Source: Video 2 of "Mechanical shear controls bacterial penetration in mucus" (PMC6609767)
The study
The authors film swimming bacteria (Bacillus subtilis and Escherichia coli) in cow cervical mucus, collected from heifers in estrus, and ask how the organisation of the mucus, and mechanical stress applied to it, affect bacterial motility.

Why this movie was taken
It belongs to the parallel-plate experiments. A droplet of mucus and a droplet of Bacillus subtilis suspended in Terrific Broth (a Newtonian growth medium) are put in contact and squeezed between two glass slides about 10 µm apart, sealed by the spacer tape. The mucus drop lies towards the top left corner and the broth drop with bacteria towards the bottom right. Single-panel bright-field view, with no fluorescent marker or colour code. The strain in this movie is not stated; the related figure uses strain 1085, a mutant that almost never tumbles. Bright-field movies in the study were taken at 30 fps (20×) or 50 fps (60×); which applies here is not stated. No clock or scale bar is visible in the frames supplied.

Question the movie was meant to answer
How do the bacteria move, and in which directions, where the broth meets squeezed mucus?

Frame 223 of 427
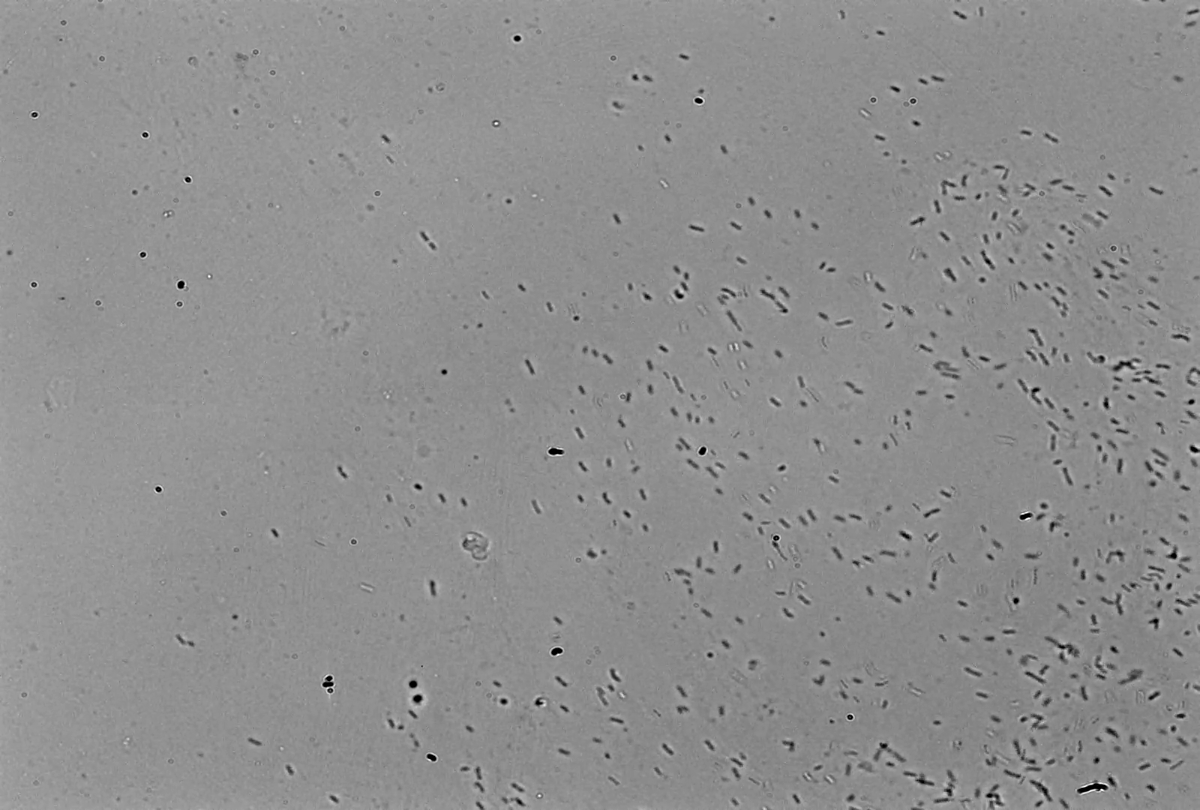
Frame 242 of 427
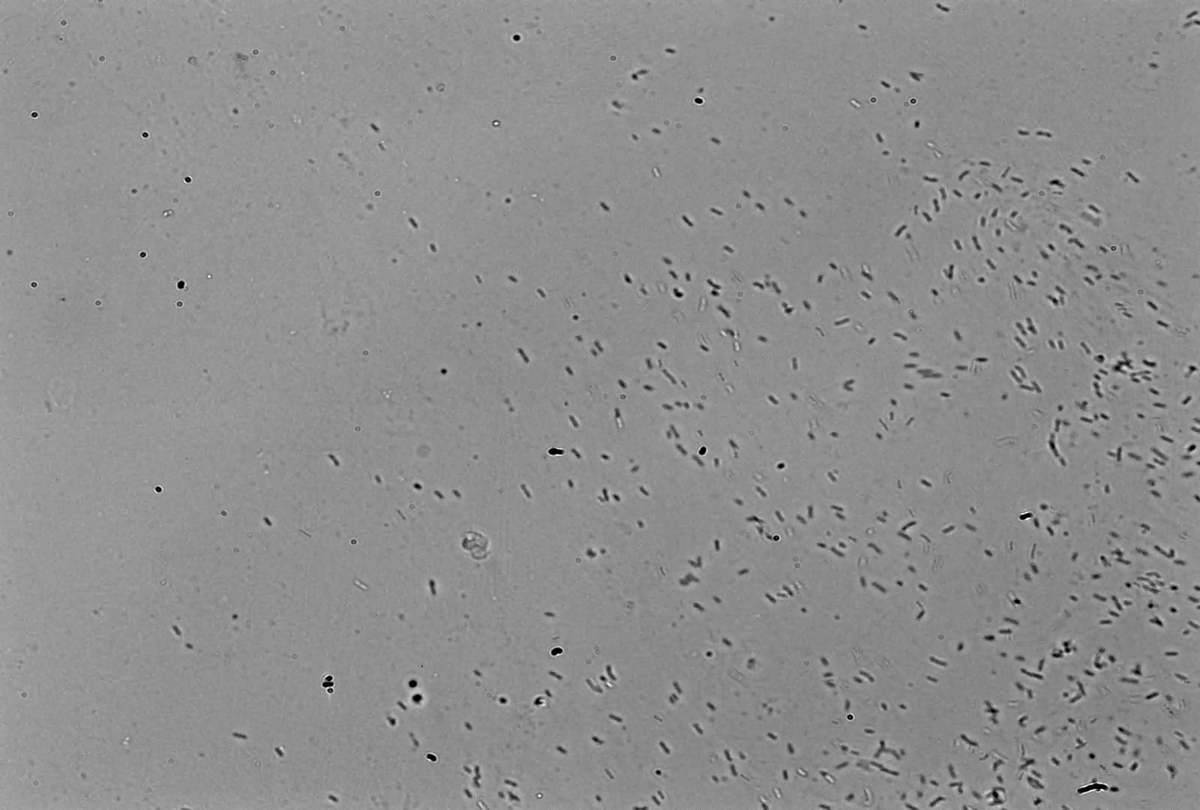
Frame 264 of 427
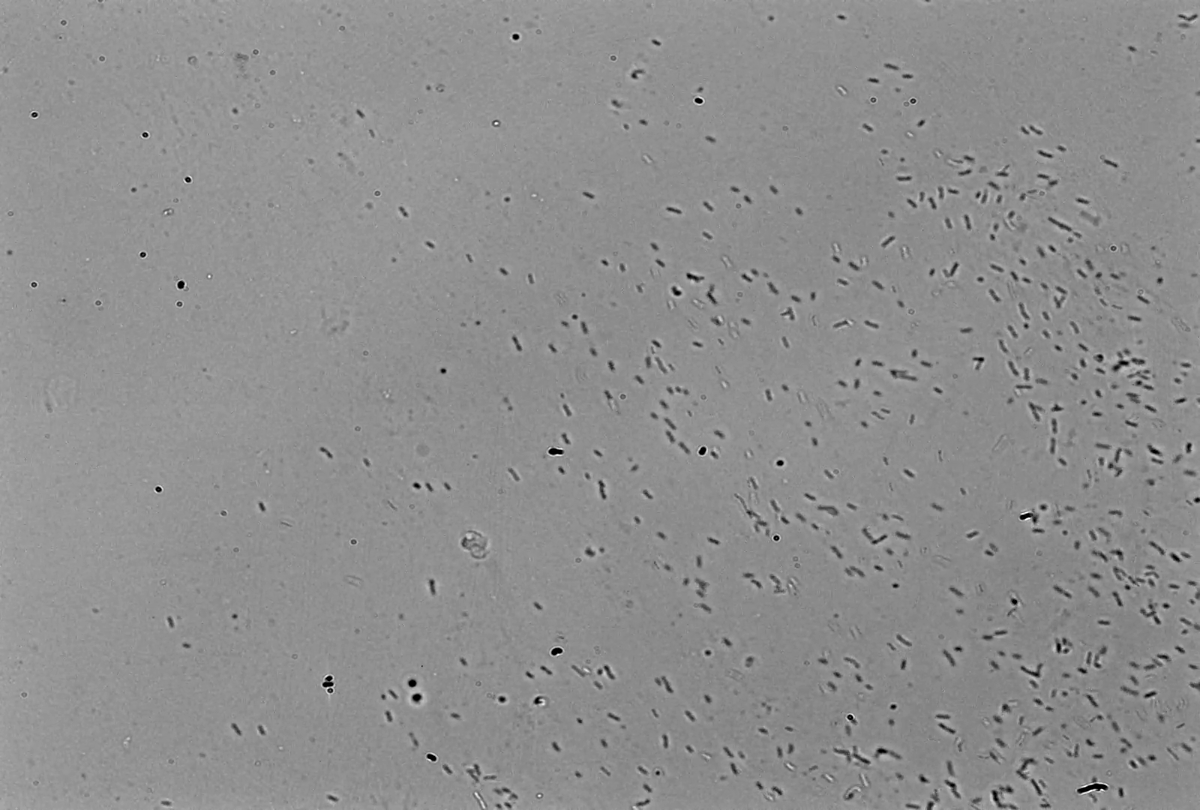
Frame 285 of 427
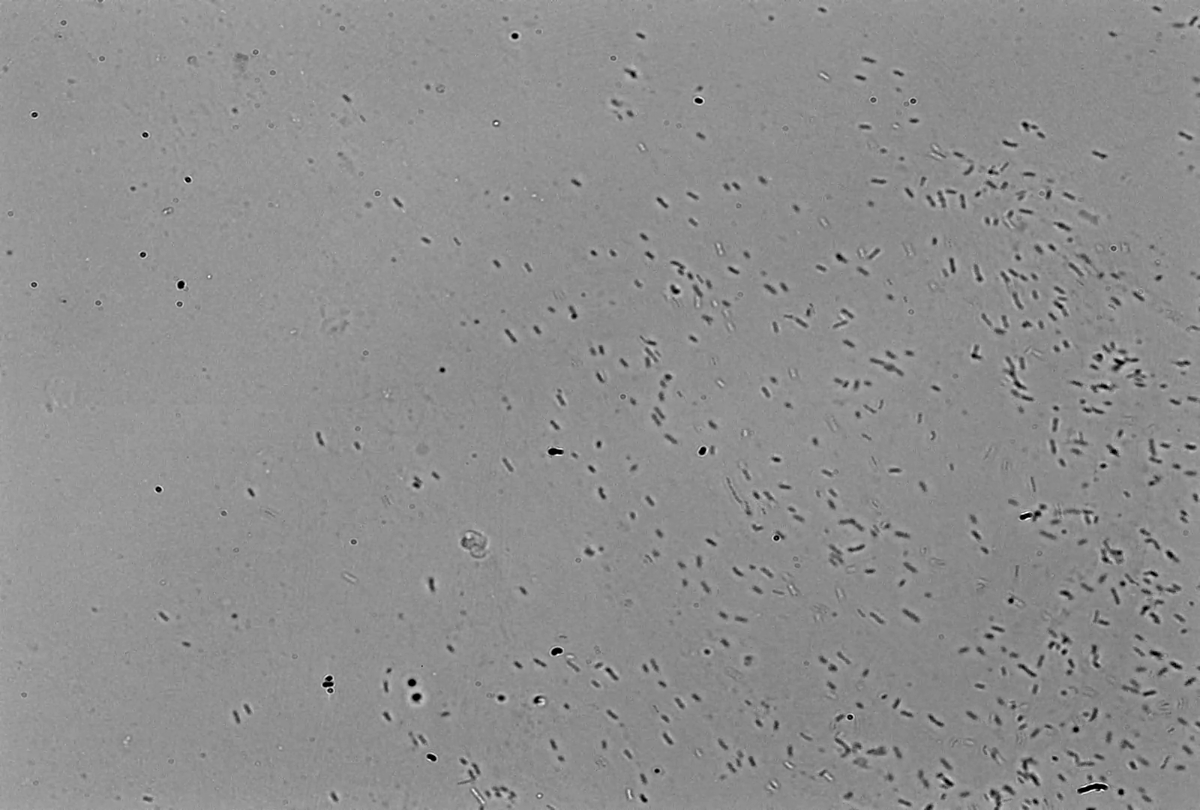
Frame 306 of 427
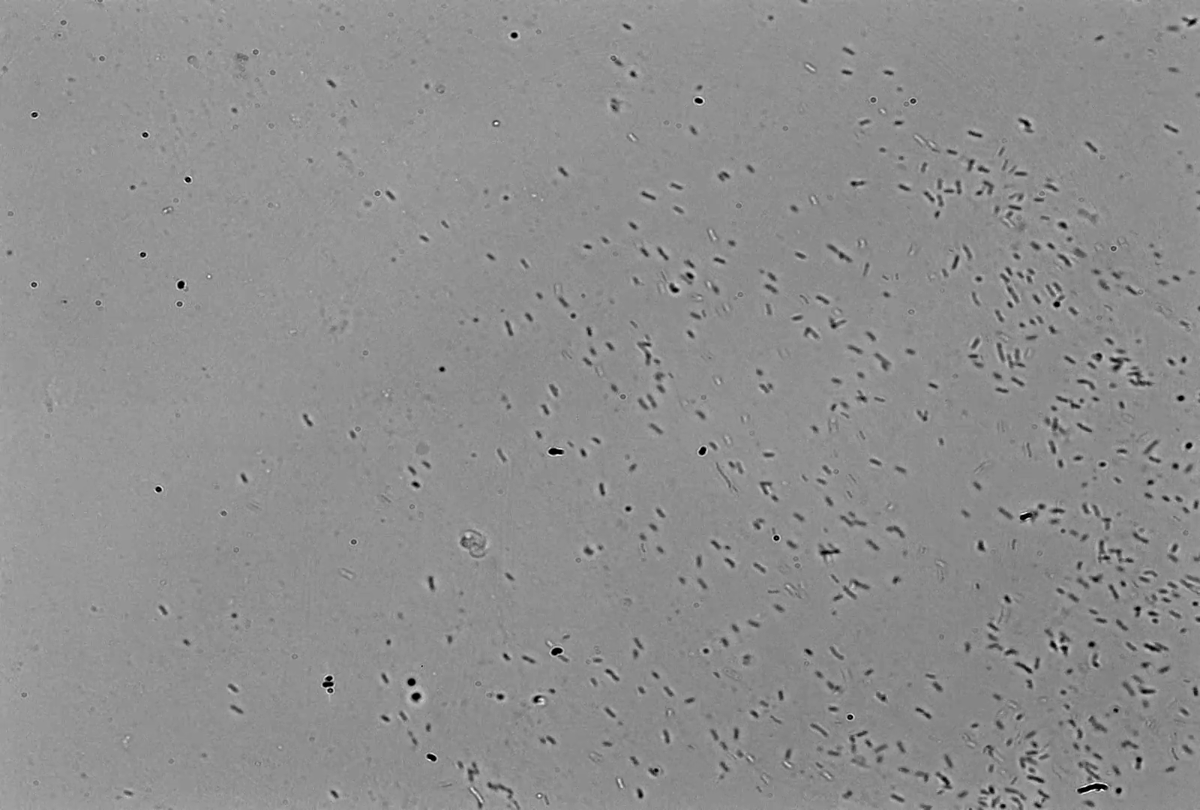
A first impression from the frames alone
A rod halts and backs out along its own axis, followed by a second from the same spot. Seen in the tracked frames: an inward rod stops, reverses without visibly swinging round and gains over two body lengths toward the broth; another leaves the same spot behind it. If this is the strain that almost never tumbles (not stated for this movie), directional reversal is unexpected from ordinary run-and-tumble behaviour. Established: reversal without turning is known for confined or obstructed bacteria, including jammed E. coli in swarms. Inference: blocked mucin pores may make the flagellar bundle re-form at the other end. Shared timing and place suggest a common obstruction, though elastic recoil could start the motion.

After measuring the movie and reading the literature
Swimming rod reverses without turning in squeezed mucus
One bacterium creeping into squeezed mucus stops for about half a second and then swims back out without turning its body round, a back-up manoeuvre the paper itself already describes for thin mucus films and explains by the flagella regrouping at the other end.

What could not be tested comes first: flagella are unlabelled, the strain is not stated for this movie, and there is no broth control. The mechanism below is therefore inferred.

The first reader saw a rod in squeezed cervical mucus stop, back out toward the broth, and be followed by a second rod from the same spot. For one of the two rods the reversal holds. The rod at about (698, 606) is followed without a gap from frame 153. It creeps inward at 0.42 px/frame, stalls from frame 240 to 253, then moves outward at 1.70 px/frame in frames 260-285, about three body lengths. With 0.383 um/px from the bar of Fig 1C and an inferred 30 fps, that is roughly 5 um/s in and 20 um/s out. Its axis never turns more than 16.5 degrees in a frame and it never shortens to an end-on view, so it did not swing round.

Two details fail. The retreat leaves at about 30 degrees to the entry line and is 22.5 px to the side after 41 px. And the second rod came out of a small clump about one body length away, while the rod that seemed to have arrived there passed alongside and carried on into the clump. Its own earlier path is hidden in the clump, so its reversal and a common obstruction are not shown.

Recoil is a poor explanation. All eight neighbours measured were still or moving inward, and the retreat picked up again after a near-stall. The whole-field median stayed inward. A self-propelled reversal fits best; regrouping of flagella is probable, a motor switch cannot be excluded.

The source paper makes this reversal a main finding in thin films: cells, including smooth swimmers, stop and return without U-turns, and stained flagella re-form at the opposite side in about 0.6 s. The turnaround here, about 20 frames, is compatible. The paper also mentions rare, non-retracing reversals in the bulk of unsheared mucus. For parallel plates it reports inward invasion only, and Fig 1C cannot show direction. Figs 5-7 were not opened. Jammed E. coli lacking motor switching do the same (PMC7326100).

What is left is one clean cell in a geometry not discussed for reversal. Its fast return is not typical: outward segments in the middle zone had a lower median speed than inward ones (0.55 against 0.80 px/frame). A screen gave 42 candidates among 1362 tracks, unverified. This is an ordinary instance of a reported behaviour, and I score it low.

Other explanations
1. Elastic recoil of mucus or flow (<5%): predicts short, decaying motion shared by neighbours. 8 of 8 neighbours were still or moved inward, two slow landmarks shifted only ~1-3 px, and the retreat picked up again after a near-stall.
2. Identity swap (rod 1 <3%; rod 2 open): rod 1 is isolated and gap-free from f153; the second 'reversal' did involve crossing cells.
3. Fast body flip (<3%): axis step <=16.5 deg/frame and no shortening.
4. Reversal by motor switching, as in a run-and-tumble strain (~20%): cannot be excluded, strain and flagella unknown.
5. Set off by the approaching neighbour (~5%): track 824 came within ~1 body length; rod 1 kept accelerating away afterwards. Not tested further.

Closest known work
Nearest: PMC6609767 (opened, source). Same organism, mucus and reversal without turning; differs in geometry (thin film vs plates) and in closely retraced tracks.
PMC7326100 (opened, passages): jammed E. coli delta-cheY cells in swarms stop and back up without motor switching, also cells grown in bulk liquid; same behaviour, different species and medium. It cites Cisneros et al. 2006, 'Reversal of bacterial locomotion at an obstacle', probably the source paper's ref 36 (inferred; not found in the search, not opened).
PMC5703839 (not opened, search extract): bacteria in soft agar leave dead ends by reversing, filaments flipped to the other side.
PMC6502825 (not opened, search extract): E. coli hopping and trapping in porous media.
Left as new: only that one rod did this between plates, leaving off its entry track.

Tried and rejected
Camera drift, bulk outward flow and recoil as cause: rejected. First landmark-drift attempt on moving debris gave meaningless values; a first axis-turn estimate read the wrong column and a second jumped by up to 90 deg at f161, most likely an orientation-fit ambiguity; replaced by intensity-weighted moments, which for the second rod still gave a 48.7 deg step at f266, where it is merged with the clump. Automatic screen: 42 in-then-out candidates among 1362 tracks, not checked by eye; many have merged blobs or lie in the crowded broth side, so no reversal rate is claimed. Shared obstruction at a faint ring near (696,614): rod 1's leading end lay on it, but another rod passed it inward at f208-216 and rod 2 turned away from it: not supported. A broth comparison was impossible.

